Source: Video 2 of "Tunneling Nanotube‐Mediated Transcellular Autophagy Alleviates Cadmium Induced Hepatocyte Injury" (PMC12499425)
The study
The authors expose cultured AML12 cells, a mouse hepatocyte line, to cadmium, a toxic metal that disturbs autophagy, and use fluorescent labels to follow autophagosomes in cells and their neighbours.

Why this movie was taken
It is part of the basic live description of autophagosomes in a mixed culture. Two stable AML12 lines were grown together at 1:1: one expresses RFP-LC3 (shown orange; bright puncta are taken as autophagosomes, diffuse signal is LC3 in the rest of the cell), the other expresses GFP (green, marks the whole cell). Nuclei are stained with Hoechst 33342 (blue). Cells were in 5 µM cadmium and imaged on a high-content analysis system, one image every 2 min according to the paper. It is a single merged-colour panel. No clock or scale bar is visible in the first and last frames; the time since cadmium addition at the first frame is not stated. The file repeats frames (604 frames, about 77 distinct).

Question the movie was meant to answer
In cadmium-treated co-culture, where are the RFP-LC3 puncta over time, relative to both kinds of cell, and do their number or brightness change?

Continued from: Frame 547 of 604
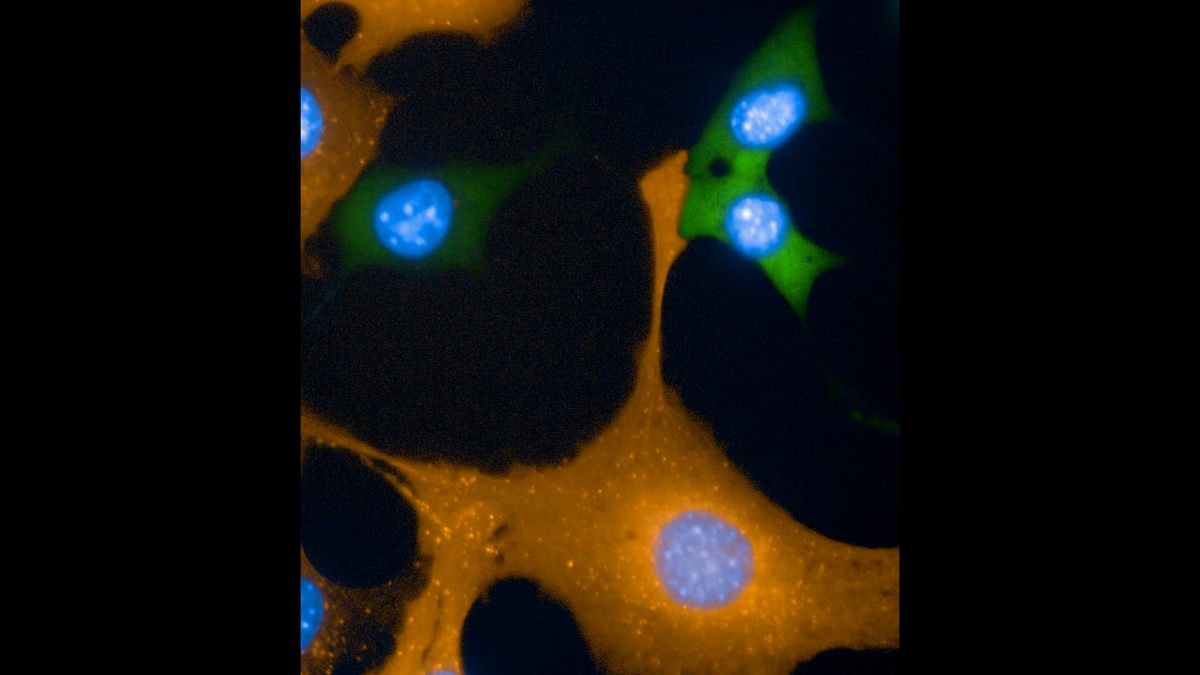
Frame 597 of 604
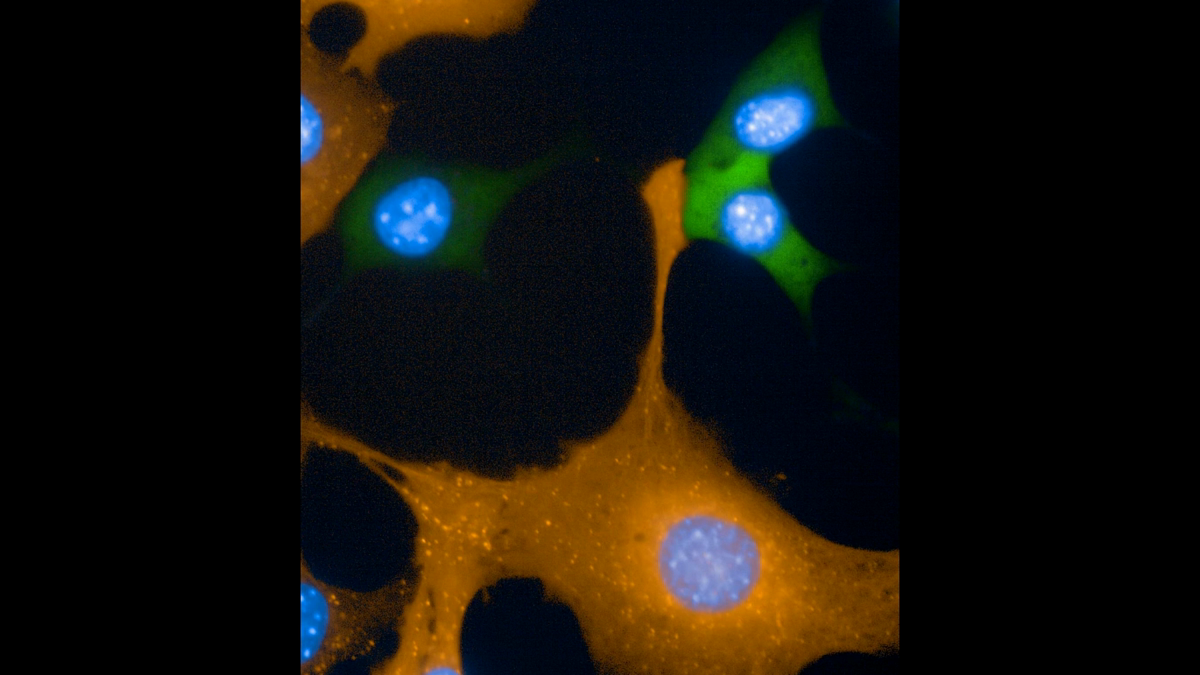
The GFP partner completes its spread against its GFP neighbour over about 10 minutes: the enclosed hole shrinks and fades steadily until only a slightly darker patch remains. Actin-driven protrusion from one or both margins probably seals or overlaps the gap, but shared GFP still cannot show whether a junction formed. Its nucleus moves further toward the RFP-LC3 contact, while its remote tail remnant almost disappears, by withdrawal or defocus, so the polarity switch holds to the end.

The RFP-LC3 process draws in and blunts its pointed flap, and the interface becomes smoother. The large cell's margin turns more ragged near the process base, and a small RFP-positive fragment appears outside its edge only at the end; it could be a ruffle, shed material or debris.

RFP-LC3 puncta remain around the nucleus, in the adjoining RFP-expressing region and, sparsely, in the process. Neither their number nor brightness shows a clear trend over these minutes, and none convincingly enters the GFP partner. Sustained, widening contact therefore yields no demonstrable transfer here, although dim or rare events could escape detection. The other GFP cell still lies against its RFP-LC3 neighbour and keeps a few faint RFP-channel specks beside its nucleus, which remain the only candidates for acquired LC3.

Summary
LC3 is diffuse until autophagy lipidates it onto forming autophagosomes, so RFP-LC3 puncta mark autophagosomes and possibly some autolysosomes. The RFP-LC3 hepatocytes begin with many puncta, crowded around the nucleus of the large cell and scattered outward, and puncta persist to the end at about 120 min. The cells meanwhile remodel their contacts. At 0–48 min, the large cell's process spreads and forks while its GFP partner's arm thins to a strand. By about 62 min, the partner has drained its tail and refilled that arm, reversing its polarity, and a second, initially isolated GFP cell has crept against another RFP-LC3 cell. The process reels in its beaded side branch, which snaps back to a stub by about 90 min. From about 78 min the GFP partner spreads into a broad sheet, and by about 120 min the hole between it and its GFP neighbour has nearly closed. Actin protrusion and rear contraction probably drive this. Times assume one distinct image every 2 min (61 distinct images), starting at the first frame.

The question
The movie answers this partly. Clear puncta stay in RFP-LC3 cells: perinuclear, across the lamella and sparsely in the process (frames 1, 77, 467, 597). The GFP partner and its neighbour show no convincing puncta, even where contact is broad (467, 597). The second GFP cell differs: faint RFP-channel specks move down its process to its nucleus (frames 157–347) and a few stay there, so they are probably carried by the cell. They also show some Hoechst-channel signal and are far dimmer than true puncta, so RFP-LC3 transfer is neither shown nor excluded.

No reliable change in number or brightness can be read. Perinuclear counts fluctuate without a trend. Counts beside the large cell are higher after about frame 377, and lamellar ones recover then, but that coincides with a focus shift toward the cell base, and the background darkens throughout. Without an untreated control or flux measurement, cadmium's effect cannot be judged.

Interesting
1. The specks in the second GFP cell start at the tip of its thin process, close to the RFP-LC3 process, and travel inward. I am confident of the movement, unsure of the cargo; autofluorescent lysosomes are a serious alternative. Autophagosomes pass through nanotubes between carcinoma cells (PMC5400557). Test with GFP-only cultures, a lysosomal marker and confocal sectioning. The RFP-LC3 cell nearest it shows faint GFP patches in frame 1, which could be transfer the other way, overlap or debris; confidence is low.

2. The retracting RFP-LC3 branch becomes beaded (307), parts under tension between 437 and 447, and leaves a fragment (467, 597). Deposited membrane, perhaps migrasome-like, could carry LC3 between cells without stable contact. I am confident of the remnant, unsure of its nature. Test with membrane and migrasome markers and correlative electron microscopy.

3. The GFP partner moves cytoplasm and nucleus toward the RFP-LC3 contact (237–597). I am confident of the reversal, but the GFP neighbour may be the attraction. Adhesion could set polarity through Rac and Rho. Test with activity biosensors, cadherin blockade, and cultures with and without cadmium.

